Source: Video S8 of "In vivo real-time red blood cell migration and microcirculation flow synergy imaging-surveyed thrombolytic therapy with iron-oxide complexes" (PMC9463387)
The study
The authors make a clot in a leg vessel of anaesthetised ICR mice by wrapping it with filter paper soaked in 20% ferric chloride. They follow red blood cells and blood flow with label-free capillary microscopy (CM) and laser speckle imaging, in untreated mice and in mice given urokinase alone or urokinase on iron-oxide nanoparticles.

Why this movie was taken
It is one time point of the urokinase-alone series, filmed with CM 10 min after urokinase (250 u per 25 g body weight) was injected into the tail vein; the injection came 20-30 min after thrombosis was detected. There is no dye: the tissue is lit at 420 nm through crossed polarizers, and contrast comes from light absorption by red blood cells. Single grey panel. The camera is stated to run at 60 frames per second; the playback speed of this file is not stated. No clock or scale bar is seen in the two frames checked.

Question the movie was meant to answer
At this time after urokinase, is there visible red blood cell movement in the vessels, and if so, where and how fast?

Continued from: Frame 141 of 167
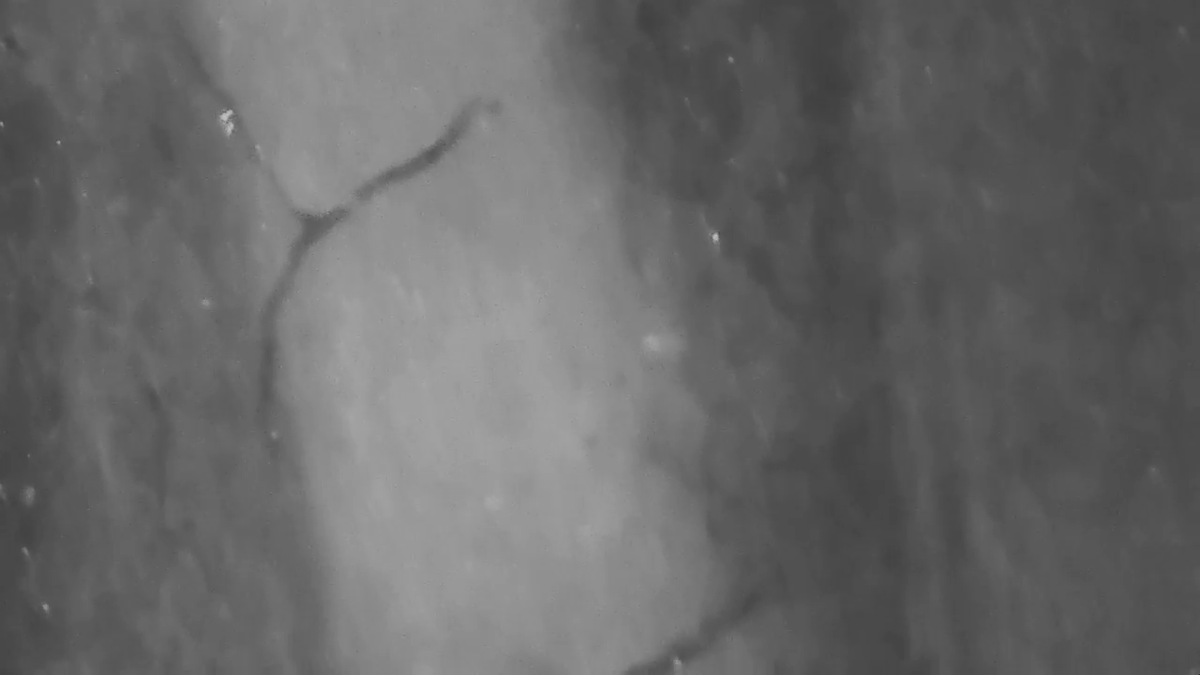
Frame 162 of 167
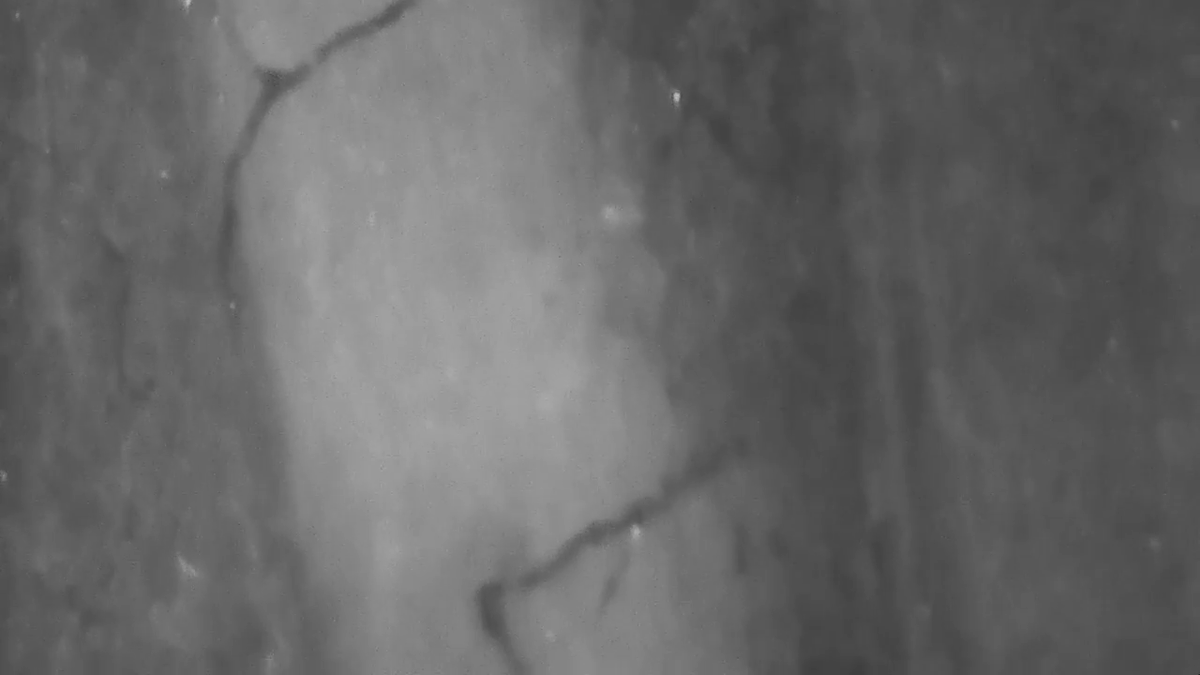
The leg's slide uncovers more of the second blood-filled microvessel, whose red cells show no visible transport of their own. The slide is slow and fairly even at first, then jumps quickly and stays faster than before. The oblique segment proves to continue past a sharp elbow, with a faint side branch, so it belongs to a small network. The elbow is about one and a half times as wide as the oblique limb and darker: the vessel may turn in depth there, lengthening the light path through haemoglobin, or two vessels may meet. Packed stagnant cells are possible too, but the elbow is in view too briefly to tell.

At the earlier junction, the pale notch stays in place; it becomes a little less pale but remains well within the range it has shown before, so this is not evidence of filling.

The vessel's other end fades into the dark band without a visible join. Lengthwise streaks there make myoglobin-rich muscle at least as plausible as a large vessel. Urokinase-driven reflow remains unshown, and faster sliding weakens this test.

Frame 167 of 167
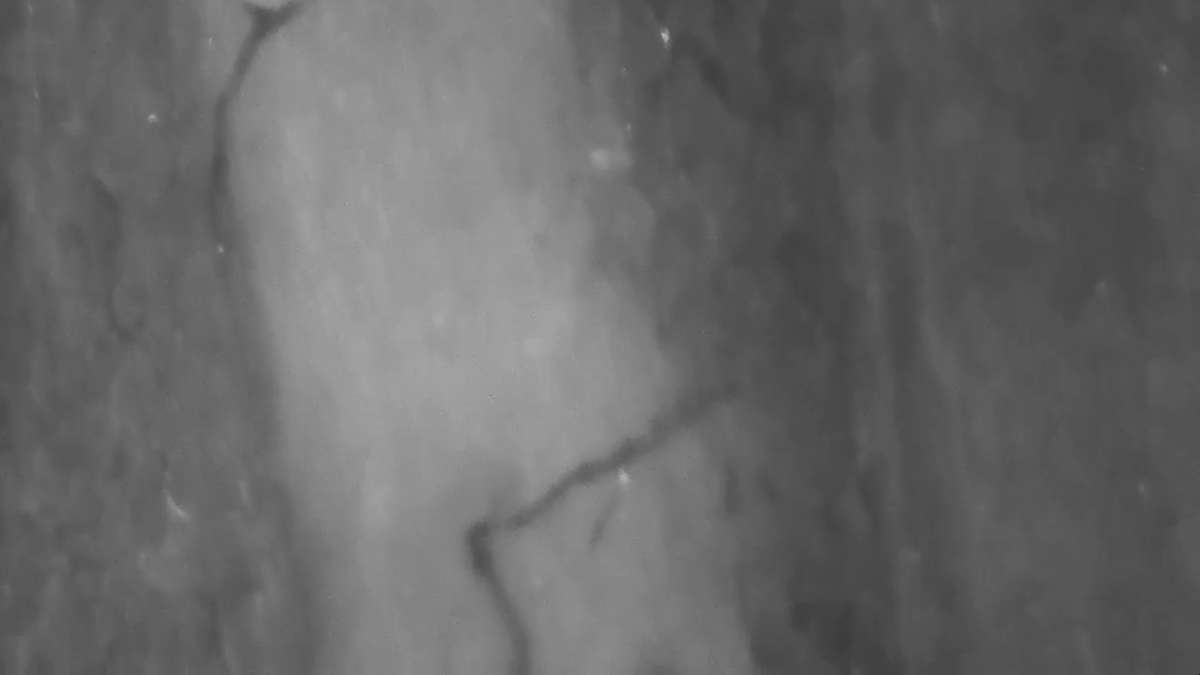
The second microvessel carries its red-cell column along with the tissue, and no transport of its own appears as the slide drops from fast to less than half that pace. The elbow stays wide and dark, and the lumps along the oblique segment hold their spacing from it throughout. Clusters carried by brisk flow should have changed that spacing, so fixed bends, narrowings or stalled cells fit better. A diffuse shadow runs from the elbow away from the visible limb, favouring a deeper vessel joining there. The limb beyond the elbow is uncovered, not refilled, and the vessel draws slightly ahead of the speck beside it.

The tissue has travelled in one direction through the whole clip without once reversing, which best fits the leg or camera being moved to survey vessels.

The movie thus shows no red-cell movement 10 minutes after urokinase, and no speed can be measured. Stalled or very slow blood is the likelier reading, but evenly packed flow remains possible. No clot is seen, so this clip alone cannot show what stopped the blood or whether plasmin had begun cutting fibrin.

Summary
Red cells absorb strongly at 420 nm, so blood-filled microvessels appear dark. Arterial pressure normally drives these cells onward. Ferric chloride injures endothelium, possibly with help from lysed red cells (PMC4116643), and promotes platelet-fibrin clots; urokinase makes plasmin, which cuts fibrin. Here, 10 minutes after urokinase, several microvessels still hold red cells, but none visibly moves along a vessel. The whole tissue slides lengthwise at uneven speed and never reverses, so the leg or camera was probably moved to survey it. Vessels travel roughly a tenth to a fifth farther than most surface specks, so tissue layers shear or lie at different depths.

A winding microvessel keeps its bends and continuous column from frame 1 until it leaves view near frame 63. A Y-shaped vessel is uncovered from about frame 65, and its junction is clear by frame 86. An elbowed vessel enters near frame 135 and remains at frame 167. These arrivals are not refilling. If recorded and played at 60 frames per second, the clip spans about 2.8 seconds. No clot edge is identified, and the broad dark band may be a large vessel or muscle.

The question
The movie answers this partly: no red-cell movement is visible in any vessel, so no speed can be given. The best evidence is the winding vessel in its sharpest view (frames 29-41), the Y-junction during the near pause at frames 87-92 and the slower stretch between 122 and 135, and the elbowed vessel's lumps keeping their spacing (frames 156-167). Faint marks do creep along the Y-vessel, but marks in the tissue beside it creep similarly, which fits shear rather than flow. Density variations of about 10-20% of the column's darkness, moving a quarter to half a vessel width per frame, should have been noticed. Flow is visible in the paper's clip made before ferric chloride: a fine vessel darkens with blood within a few frames, and density streaks run along the large vessel. This favours stalled or very slow blood here. Evenly packed or fast flow could still escape notice, because each vessel is seen briefly. The clips show different fields, so urokinase's effect cannot be judged from them.

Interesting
First, a pale notch on the oblique branch stays beside the Y-junction (frames 86-162), absorbing about a fifth to two-fifths as much as the column beyond it, with no steady filling. It could be a local constriction, a dip in depth or a gap in stalled blood. I am fairly sure it is fixed, but unsure of the cause. Depth scanning, a plasma dye and a pericyte or smooth-muscle marker would separate these.

Second, the elbowed vessel looks lumpy, and its elbow is about one and a half times as wide as its oblique limb, and darker (frames 162-167). Red-cell aggregates could do this, as could bends or a deeper vessel joining there. My confidence in aggregation is low. Longer imaging with the leg still, and labelled red cells, fibrin and platelets, would test it.

Third, these microvessels still contain blood without visible flow. Obstruction may have trapped it, or venous back-pressure may keep them filled; this is a guess. Imaging the same vessels before injury, after clotting and after urokinase, with speckle flow and arteriole-venule identification, would test it.

